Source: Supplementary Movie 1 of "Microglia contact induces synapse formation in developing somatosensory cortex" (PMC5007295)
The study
The authors use two-photon microscopy through a cranial window to film microglia and the dendrites of layer 2/3 pyramidal neurons in the somatosensory cortex of living mouse pups, and ask how the two cell types interact during early postnatal development.

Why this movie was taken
It is a close-up example of a microglial cell and a dendrite in a postnatal day 9 pup, with no drug treatment or cell ablation mentioned. Microglia are green (EGFP under the Iba1 promoter). The neuron is red (tdTomato, a cell fill introduced by in utero electroporation at embryonic day 14-15), so red shows dendrite shape, not activity. Yellow is where red and green overlap in the image, which alone does not prove contact. Single panel; z-stacks every 1 min, 21 min in total. No clock or scale bar is visible in the frames supplied; the round symbol at top right appears to be a player icon, not data.

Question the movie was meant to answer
How do the microglial cell and the nearby dendrite move or change shape over time, and is there any relation between the two?

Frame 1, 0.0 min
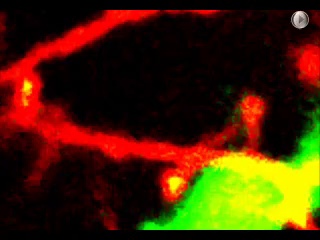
At postnatal day 9, a layer 2/3 pyramidal neuron is still building its synaptic connections, and a microglial cell lies against or very near one of its dendrites. At this age cortical dendrites are known to extend and withdraw thin, actin-driven filopodia within minutes; some meet axons and become spines, while many disappear. Microglia, the brain's resident immune cells, meanwhile extend and retract processes through the tissue, and in other work they have been linked to both removal and support of synapses. The movie asks whether the dendrite's shape changes where and when the microglia touches it.

At the start, the tdTomato-filled dendrite has a continuous shaft carrying a few protrusions, including two bulb-tipped ones near the microglia. The taller one is also joined to the shaft by a faint, slanted second limb, so it already forms a small arch. The EGFP-filled microglia shows a broad mass, probably its soma or a thick process, that overlaps one stretch of shaft, and faint EGFP beside the taller protrusion may be a fine process. The shaft farther from this mass has a low swelling but no long filopodium on its free side, giving a baseline for new growth. Contact is plausible but unproven: small overlap spots also occur inside bright dendritic structures away from the main microglial mass, where signal bleed-through or stacked depths could explain them.

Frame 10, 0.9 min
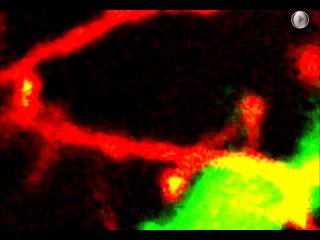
Neither cell visibly changes over this interval. The dendrite keeps both bulb-tipped protrusions at the same length, its shaft near the microglia gains no new filopodium, and the microglial mass stays against the same stretch of shaft, with the faint EGFP still beside the taller protrusion.

This says little about how stable the two cells are. One z-stack was taken per minute, so these frames probably repeat a single stack, and any actin-driven growth or microglial process movement within that minute would go unseen. For the same reason, the persistence of the overlap spots inside dendritic structures away from the main mass neither supports nor rules out real contact. The state at the start therefore remains the baseline for judging whether the dendrite later changes where the microglia lies.

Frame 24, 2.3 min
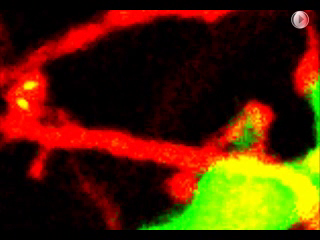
The microglia is remodelling its edge within a minute or so, while the dendritic shaft keeps its course. A pointed EGFP lobe first juts from the microglia's side arm toward the taller dendritic protrusion, then is gone one stack later, leaving a thin strand that overlaps a neighbouring tdTomato-filled structure. Such extension and withdrawal probably reflects actin-driven surveillance. A faint EGFP patch in the open space also comes and goes, perhaps a fine process crossing the imaged depth.

EGFP is now stronger in the gap beneath the taller protrusion, supporting a fine microglial process there. The protrusion looks broader, and its slanted second limb, faint at the start, is now bright up to the head, so the arch is plain. Dendritic membrane may be remodelling beside the microglia, but a distant side branch also brightened, so a focus shift could contribute. No new filopodium is clear. The lower bulb lost its overlap spot although the microglia stayed beside it, making that spot a poor indicator of contact.

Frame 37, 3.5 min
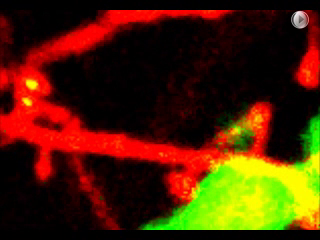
The microglia keeps reworking its thin processes while its main mass stays on the same stretch of dendrite. The strand that overlapped the neighbouring tdTomato-filled structure at 2.3 min now ends well short of it, so that apparent contact was brief, probably because the process retracted or left the imaged depth. Beside the taller protrusion, EGFP now spreads through the slanted limb and just past its outer edge, as if a fine process is probing there.

The protrusion's head has narrowed and its other limb stands straighter, while tdTomato in the slanted limb is patchier. This could be actin-driven remodelling of dendritic membrane near the microglia. However, far from the main microglial mass, a loop along the shaft filled in, and a stubby protrusion and a thin branch brightened at the same step, so a small focus or tissue shift probably explains part of it. The lower bulb remains, and no new filopodium is evident near the microglia.

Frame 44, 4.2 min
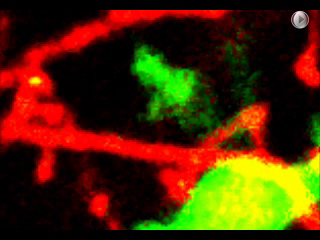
The microglia appears to have sent a broad, lobed process into the space between the two dendrites. It appears in a single stack step, connected only by faint EGFP that trails toward the slanted limb of the taller protrusion, while EGFP in the side arm dims. Such irregular, ruffled ends are typical of actin-driven microglial probing. However, a process this large, several shaft-widths across, probably did not all grow within a minute. Part of it likely swung in from another depth, and it could belong to a second microglia. A focus or tissue shift also contributes, because the distant thin branch lost most of its length and left a bulb at the same step.

The new process stops short of the dendritic shaft, and the shaft facing it has no new filopodium. The taller protrusion's slanted limb is more continuous again, so its earlier patchiness was not lasting loss of dendritic membrane. One of the two distant overlap spots has vanished without any microglial process nearby, further weakening such spots as evidence of contact.

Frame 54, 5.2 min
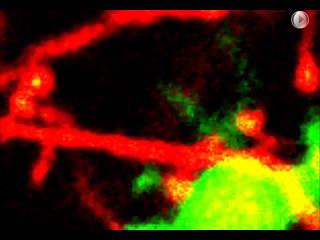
The microglia appears to have withdrawn its broad lobed process and concentrated fine processes at the dendrite. Within one stack step, the lobe shrinks to a faint strand, while EGFP strengthens around the taller protrusion and recovers in the side arm. A separate EGFP patch appears beside the lower bulb, probably another process tip. Such rapid redistribution fits actin-driven probing, although part of the lobe may simply have left the imaged depth.

The dendrite changes at the same place. The slanted limb, present in every stack until now, loses its middle. A rounded head stays on the other limb, which now leans, and a low bump is left on the shaft where the slanted limb was rooted, with EGFP lying in the gap between them. The limb has probably retracted or broken, and the bump is best read as its stump rather than a new protrusion. The microglia may have prompted the loss or merely moved into the space. A shift in focus or tissue remains a rival explanation, because the distant thin branch lost its bulb and the far loop changed shape simultaneously. If the limb stays absent when distant structures are clear, real loss becomes more likely.

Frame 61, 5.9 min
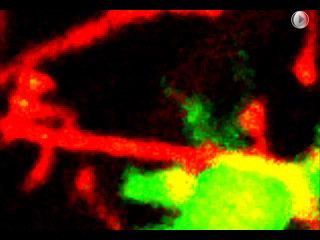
The microglia pushes a thick, blunt process past the lower dendritic bulb, along the underside of the shaft. The faint, separate EGFP patch seen there at 5.2 min is now bright and joined to the main mass, which supports its being a process tip. Actin-driven extension probably contributes, but filling this much volume in one stack step suggests that part of the process moved into the imaged depth. EGFP in the side arm fades meanwhile, so the microglia may be redistributing its processes.

The bulb is now almost wholly overlapped, yet its tdTomato remains strong and joined to the shaft. The process therefore covers or closely passes it, with no sign of removal or engulfment. On the opposite side, the slanted limb is still missing: EGFP occupies its former path, and the stump on the shaft is lower. That fits continued retraction rather than a new filopodium. The taller protrusion now stands on a single, straighter stalk with a narrower head; because the distant thin branch regained its bulb and the far loop filled in, focus shift could contribute to its shape.

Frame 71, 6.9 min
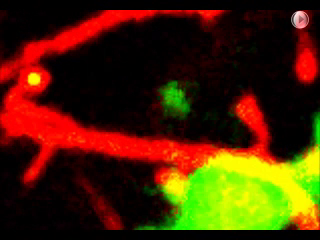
The microglia has pulled back from both sides of the dendrite while its main mass stays on the same stretch of shaft. The blunt process beyond the lower bulb is gone within one stack step, leaving only a faint wisp, and the EGFP around the taller protrusion has vanished as the side arm brightens again. An isolated EGFP patch remains between the dendrites, probably a process tip whose link lies outside the imaged depth. Rapid retraction is likely, though some of the lost volume may have shifted in depth.

The lower bulb emerges still attached and filled with tdTomato, so this brief covering did not remove it. The stump of the slanted limb has flattened into the shaft, so the arch has become a single leaning protrusion with a slimmer head. The limb disappeared while EGFP lay in its path, which suggests a local link without showing cause. The isolated patch carries no extra tdTomato signal, so engulfment of the limb is not seen. Focus or tissue shift remains a rival explanation for smaller shape changes, because the distant thin branch again lost its bulb and the far loop changed shape, with a strong overlap spot far from any visible microglial process.

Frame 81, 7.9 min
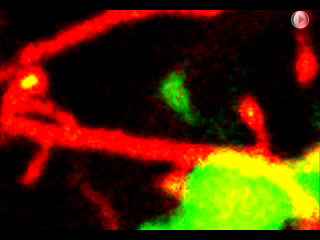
The microglia seems to keep a process stationed between the two dendrites while its other fine processes withdraw. The isolated EGFP patch has become brighter and longer, and its tail now points through faint, broken EGFP toward the base of the taller protrusion. This supports its being a process tip with a thin link to the main mass, although a second microglia is still possible. Meanwhile, the side arm's upper extension fades and the wisp beyond the lower bulb disappears, so probing probably continues by local, actin-driven extension and retraction.

The lower bulb keeps its link to the shaft but now tapers and has much less overlap, consistent with the microglial process having cleared it. The taller protrusion has a rounder head on a slender neck. Its slanted limb has not returned although the distant stubby protrusion is well filled, so a general loss of focus is unlikely to explain the missing limb. No new filopodium forms near the microglia. Some reshaping may still reflect focus, because the far loop reopened at the same step. The tiny overlap spot in the taller head is not good evidence of contact.

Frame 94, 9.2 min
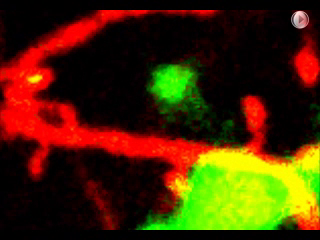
The microglia appears to build up its outlying process between the two dendrites rather than withdraw it. In one stack step, the slender EGFP patch becomes a brighter, rounded tip, and the faint EGFP behind it broadens toward the dendritic shaft near the taller protrusion. This strengthens the case for a link to the main mass, though the trail is still broken and a second microglia remains possible. Actin-driven swelling of the tip is likely, but part of it may have moved into the imaged depth.

The dendrite stays intact where the main mass lies, and the shaft facing the trail gains no filopodium. The taller protrusion straightens, with a blunter head that has lost its overlap spot. The lower bulb becomes narrower, and dim tdTomato appears just below it, either shifted dendritic membrane or another structure entering the imaged depth. These changes are not specific to the microglia's neighbourhood: the distant stubby protrusion shortens and the far loop opens into a ring at the same step, so ordinary dendritic motility or focus shift could explain them.

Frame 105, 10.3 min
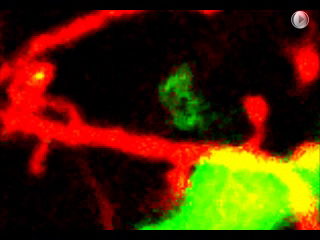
The microglia appears to reshape its outlying process toward the dendrite instead of continuing to build it up, so the swelling at 9.2 min was short-lived. In one stack step, the compact tip becomes a dimmer, elongated, ragged patch with a hollow centre, and its lower end now lies closer to the shaft. Actin-driven spreading of the tip into thin folds could produce this, although the brightest part may have left the imaged depth. Faint EGFP still trails toward the base of the taller protrusion, but the link remains unproven.

A narrow gap separates the process from the shaft, which has grown no clear filopodium there. The taller protrusion now has a rounder head on a distinct neck, with no obvious EGFP around it. The lower bulb has lost most of its overlap and blends into dim tdTomato below, while staying joined to the shaft, so the dendrite shows no sign of loss. The far loop narrowed at the same step, so focus shift may contribute.

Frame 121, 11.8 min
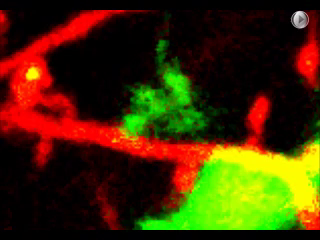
The microglia has spread its outlying process onto a stretch of dendritic shaft that no microglial process had visibly touched before, closing the gap seen at 10.3 min. Over two successive stacks, the ragged patch first broadens into dim lobes whose edge reaches the shaft. It then brightens, with a compact EGFP tip at the shaft and speckled overlap in the tdTomato beneath it. Because this overlap grows together with an adjoining process, it is better evidence of contact than the isolated spots, although stacked depths could still mimic it. Actin-driven spreading of thin folds probably contributes, along with volume entering the imaged depth.

A thin EGFP strand now runs from the process away from the dendrite. It may be a newly extended branch or the stalk that supplies the process, so the earlier case for a link to the main mass is weaker and a second microglia becomes more plausible.

The shaft has no filopodium at the new site yet, which makes this a useful before-outgrowth baseline. The taller protrusion's slimmer head and the distant stubby protrusion's shortening are not specific to this site.

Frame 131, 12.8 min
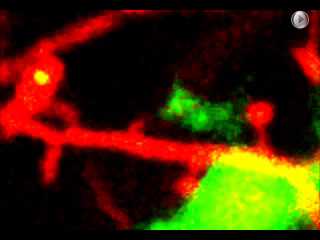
A short protrusion now rises from the dendritic shaft almost exactly where the microglial process touched it at 11.8 min, a site that was smooth before. It stands about two-thirds of a shaft width tall, leans toward the departing process, and is filled with tdTomato and joined to the shaft, so dendritic membrane has probably been pushed out by new actin assembly, as in an early filopodium. The microglia has meanwhile withdrawn its compact tip, along with the speckled overlap and the thin strand. Its process now lies as a ragged band reaching toward the taller protrusion's rounded head.

This order, contact over two stacks and then outgrowth by the next, is the clearest hint so far that touch could trigger local protrusion, perhaps through calcium and actin signalling in the dendrite. It is one event, however, and the bump might have been hidden beneath the tip or pulled out as it left. The distant stubby protrusion also lengthened and the tissue shifted slightly, but earlier stacks that showed that protrusion just as well had a smooth shaft here, so focus alone is an unlikely cause. The bump must persist or grow to be convincing.

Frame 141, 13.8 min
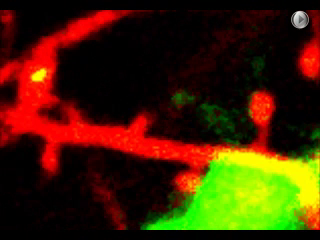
The new protrusion has persisted and grown after the microglia's touch. In one stack step it becomes longer, thicker and brighter with tdTomato at its tip, standing as a stout finger on the shaft, so it now looks like an early filopodium. Continued actin assembly is probably pushing the membrane outward. Meanwhile the microglial process has shrunk to faint, broken EGFP nearer the taller protrusion, through retraction, loss from the imaged depth, or both. Growth therefore seems not to need continued contact, and with no visible process at the tip, pulling by the microglia is a less likely explanation for this step.

The distant stubby protrusion shortened as this one lengthened, so a uniform focus change would not easily explain both. Tissue movement still contributes, however: the far loop and a neighbouring tdTomato-filled structure changed shape, and the taller protrusion's head lengthened. The sequence supports contact-triggered outgrowth, but chance filopodial growth remains possible from one event.

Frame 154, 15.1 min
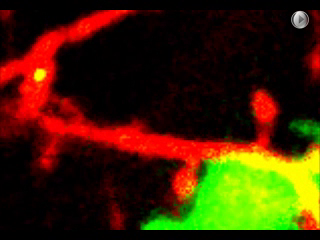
The new dendritic protrusion has shrunk to a low bump, less than half its former height, within one stack step, just as the last of the microglial process beside it disappears. A filopodium that fails to find a partner can collapse this fast as its actin disassembles, so this may be a true retraction. Focus or tissue shift is a strong rival, however: the distant stubby protrusion, far loop and thin branch all dim or thin at the same step, and a neighbouring tdTomato-filled structure moves mostly out of view. The apparent growth at 13.8 min therefore cannot yet be called lasting.

The microglia now extends a blunt EGFP process from its side arm toward the taller protrusion's neck, stopping short of it, so its probing has probably moved to that side, with depth shift contributing. The taller protrusion persists, leaning slightly. The lower bulb's neck, which had been very thin and dim at 12.8 and 13.8 min, has filled out again, so neither protrusion has been removed.

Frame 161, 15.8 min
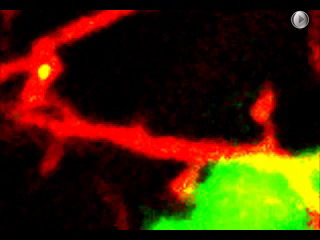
The microglia has withdrawn its latest probe: the blunt EGFP process aimed at the taller protrusion's neck is gone within one stack step, leaving only a faint rim along the side arm. It did not visibly reach the neck, so this looks like another brief, actin-driven probe, although it may have left the imaged depth. The faint EGFP specks on the protrusion's other side are too weak to call a process.

The new dendritic protrusion has not regrown and remains a low shoulder on the shaft, with no microglial process beside it. Because the distant stubby protrusion has filled out again, a uniform focus loss explains this less well, and true retraction becomes somewhat more likely. If so, the outgrowth that followed contact lasted only a few minutes and was not stabilised.

The taller protrusion's head tilts and narrows on a thinner neck, while the lower bulb becomes more angular and still joins the shaft. Both may be ordinary spine-like motility, with tissue shift contributing, since the branch point beyond the far loop also changed shape.

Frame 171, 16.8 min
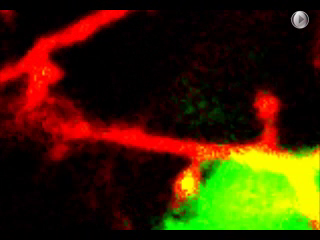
A shift in tissue or focus probably dominates this step, so little of the apparent remodelling can be assigned to either cell. The dendrite's far loop fades to a haze, its shaft thins and the distant stubby protrusion shortens, all within one stack step and away from the main microglial mass.

The microglia leaves only a sparse scatter of faint EGFP between the dendrites, slightly broader than before. This may be fine process folds at the edge of the imaged depth, but it is too weak to show renewed probing. No EGFP process reaches the site of the earlier outgrowth, where the shaft keeps only a low shoulder. That fits a retracted filopodium, though the shift weakens this reading.

The lower bulb now has a rounder head on a narrow neck and a strong overlap spot, as the distant spot breaks into specks. Bleed-through could explain both, so contact stays unproven. The taller protrusion's head also rounds up on a thicker stalk; both protrusions persist beside the microglia, with no sign of removal.

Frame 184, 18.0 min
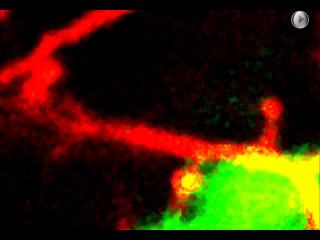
The lower dendritic bulb again looks like a rounded head on a very thin neck, as it did at 13.8 min, and the microglia may have a fine process in the gap between that head and the shaft. In one stack step, tdTomato at the neck dims while faint EGFP appears there. Actin rearrangement could narrow a young spine-like neck this quickly, but a shift in depth would also hide it, and the neck had already refilled once. The head remains bright, so there is no sign that the microglia is cutting it off or engulfing it. Its overlap spot persists while the distant specks vanish, which makes bleed-through from tdTomato alone a less complete explanation, though stacked depths remain possible.

The sparse EGFP between the dendrites thins and lies nearer the taller protrusion, whose head is smaller and slightly lower; this is too weak to call renewed contact. The earlier outgrowth site keeps its low shoulder without regrowing, consistent with a retracted filopodium. The far loop stays hazy and the distant stubby protrusion fades further, so tissue or focus shift still contributes.

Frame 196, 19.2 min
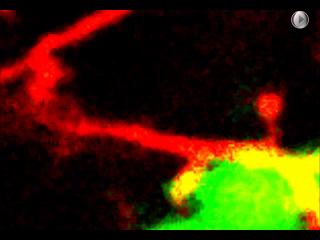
The microglia appears to have extended or shifted a process over the lower dendritic bulb, which still shows no sign of being removed. In one stack step, overlap spreads from a central spot to most of the bulb, and a thin EGFP fringe appears on the bulb's outer side, away from the main microglial mass. That fringe makes a covering process more plausible than bleed-through alone, although stacked depths could still mimic contact.

The bulb now tapers from a broad, tdTomato-filled base on the shaft. The very thin neck at 18.0 min was therefore not a lasting constriction; either its actin rearranged quickly or part of it lay outside the imaged depth. The taller protrusion changes the opposite way, with a larger, rounder head on a thinner neck, while the EGFP beside it fades.

The earlier outgrowth site is nearly smooth, with no regrowth, which supports a transient filopodium. The far branch point also changed shape, so tissue or focus shift probably contributes.

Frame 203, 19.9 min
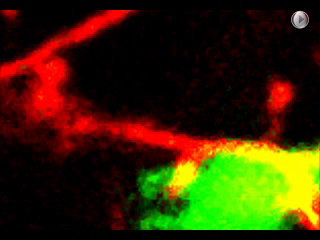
The microglia now partly surrounds the lower dendritic bulb, strengthening the 19.2 min reading that a process was passing over it. In one stack step, the thin EGFP fringe on the bulb's outer side becomes a lobed patch, and a second lobe spreads from the main mass beneath the bulb's tip. Actin-driven extension probably contributes, but so much new volume suggests that part of the process also moved into the imaged depth.

The bulb keeps a broad, tdTomato-filled base on the shaft and its tip remains visible, so the microglia is not detaching it; stacked depths still leave direct contact unproven. Around the taller protrusion, the faint EGFP is gone, and the head lengthens and leans while its stalk dims, perhaps ordinary motility. The earlier outgrowth site has no clear filopodium, leaving contact-triggered outgrowth as one transient example. The far branch point and shaft also changed, so tissue or focus shift contributes.

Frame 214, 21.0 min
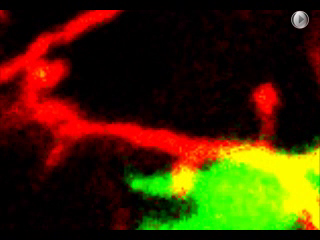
The microglia appears to gather its lobed edge beside the lower dendritic bulb into a single pointed process. In one stack step, the dim EGFP lobe becomes a brighter finger that continues outward from the overlapped bulb, while the lobe beneath the tip thins. Actin-driven remodelling could do this within a minute. The bulb stays joined to the shaft by a broad tdTomato-filled base, so 20 minutes beside the microglia have not removed it.

The dendrite's far shaft sharpens, the distant stubby protrusion returns, and the taller protrusion's stalk refills, so much of the recent fading was probably focus or tissue shift rather than lost membrane. An overlap spot also reappears near the far branch point without a visible microglial process, again showing that such spots alone are weak evidence of contact.

The earlier outgrowth site is still smooth in this clearer view, which strengthens the reading of a transient filopodium. The taller protrusion's slanted limb is also still absent, so its loss was not a passing loss of focus. The movie therefore offers one contact-then-outgrowth sequence, suggestive of local triggering but not proof.

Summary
In the postnatal day 9 cortex, a microglia keeps its main mass against one stretch of a layer 2/3 dendrite while its fine processes probe nearby for a few minutes at a time, probably by actin-driven extension and retraction. A broad EGFP process appears between the dendrites at 4.2 min and shrinks by 5.2 min. At that step the taller protrusion, until then a two-limbed arch, loses its slanted limb where EGFP lies; the stump is gone by 6.9 min and the limb never returns. Another microglial process covers the lower bulb at 5.9 min and is gone at 6.9 min. From 7.9 min an outlying process builds up, spreads (10.3 min) and reaches a smooth stretch of shaft (11.3–11.8 min). A tdTomato-filled protrusion stands there at 12.8 min, is nearly one shaft width tall at 13.8 min as the microglial process fades, falls to a low shoulder by 15.1–15.8 min, and is gone by 21.0 min. This fits a transient filopodium. The microglia covers the lower bulb again from 19.2 min. Both bulb-tipped heads persist throughout. Tissue or focus shifts contribute to many steps, notably at 16.8 min.

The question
The movie answers this partly. It clearly shows that microglial processes reshape within minutes, while the dendrite keeps its shaft and remodels small protrusions. A relation is suggested by one sequence: approach (10.3 min), apparent contact (11.3–11.8 min), outgrowth at that site (12.8–13.8 min) and collapse (15.1 min). It was the only visible microglial touch on the upper side of the free shaft, away from the main mass, and the only new protrusion there. Focus alone explains it poorly, because stacks that show the distant stubby protrusion equally well, before 11 min and at 21.0 min, have a smooth shaft. This order fits contact-triggered filopodium formation. It is not proof, because there is one event, overlap does not establish touch, and a stubby protrusion far from the microglia also changed length. The limb loss at 5.2 min is an opposite change beside EGFP, so microglial proximity does not go with growth alone. No frame shows the microglia engulfing dendritic material.

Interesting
1. The outgrowth followed a brief touch by a process tip, leaned toward that process and lengthened as it faded, whereas no new filopodium appeared beside the stationary main mass, where the tdTomato outline stays readable. New contact may act as a trigger without sustaining growth. In hippocampal slices, contacts with spines lasted about 4 min, and spine heads often sent filopodia toward the microglia, with shaft filopodia less common (PMC5964317). In this paper's slice movie of F-actin, an actin-rich patch lies at a touched spot and outlasts the contact, though some was present before. Confidence is low to moderate. Imaging dendritic calcium and actin during many touches, with matched untouched sites and microglial ablation, would test it.

2. The slanted limb disappeared within one or two stacks while EGFP lay in its path. It may have retracted on its own, been prompted by the microglia, or been broken; no tdTomato builds up in the isolated EGFP patch afterward. That the limb was lost is fairly certain; the cause is a guess. Faster volumetric imaging with membrane-labelled cells would show which moved first.

3. The lower bulb was covered twice (5.9 and 19.2–21.0 min), and its neck thinned and refilled twice (12.8–15.1 and 18.0–19.2 min), yet it stayed attached. The microglia may be inspecting it or interacting with an unseen axon terminal. Survival is fairly certain; the purpose is a guess. Labelling axons, tracking bulb volume for hours, and electron microscopy of the same site would help.

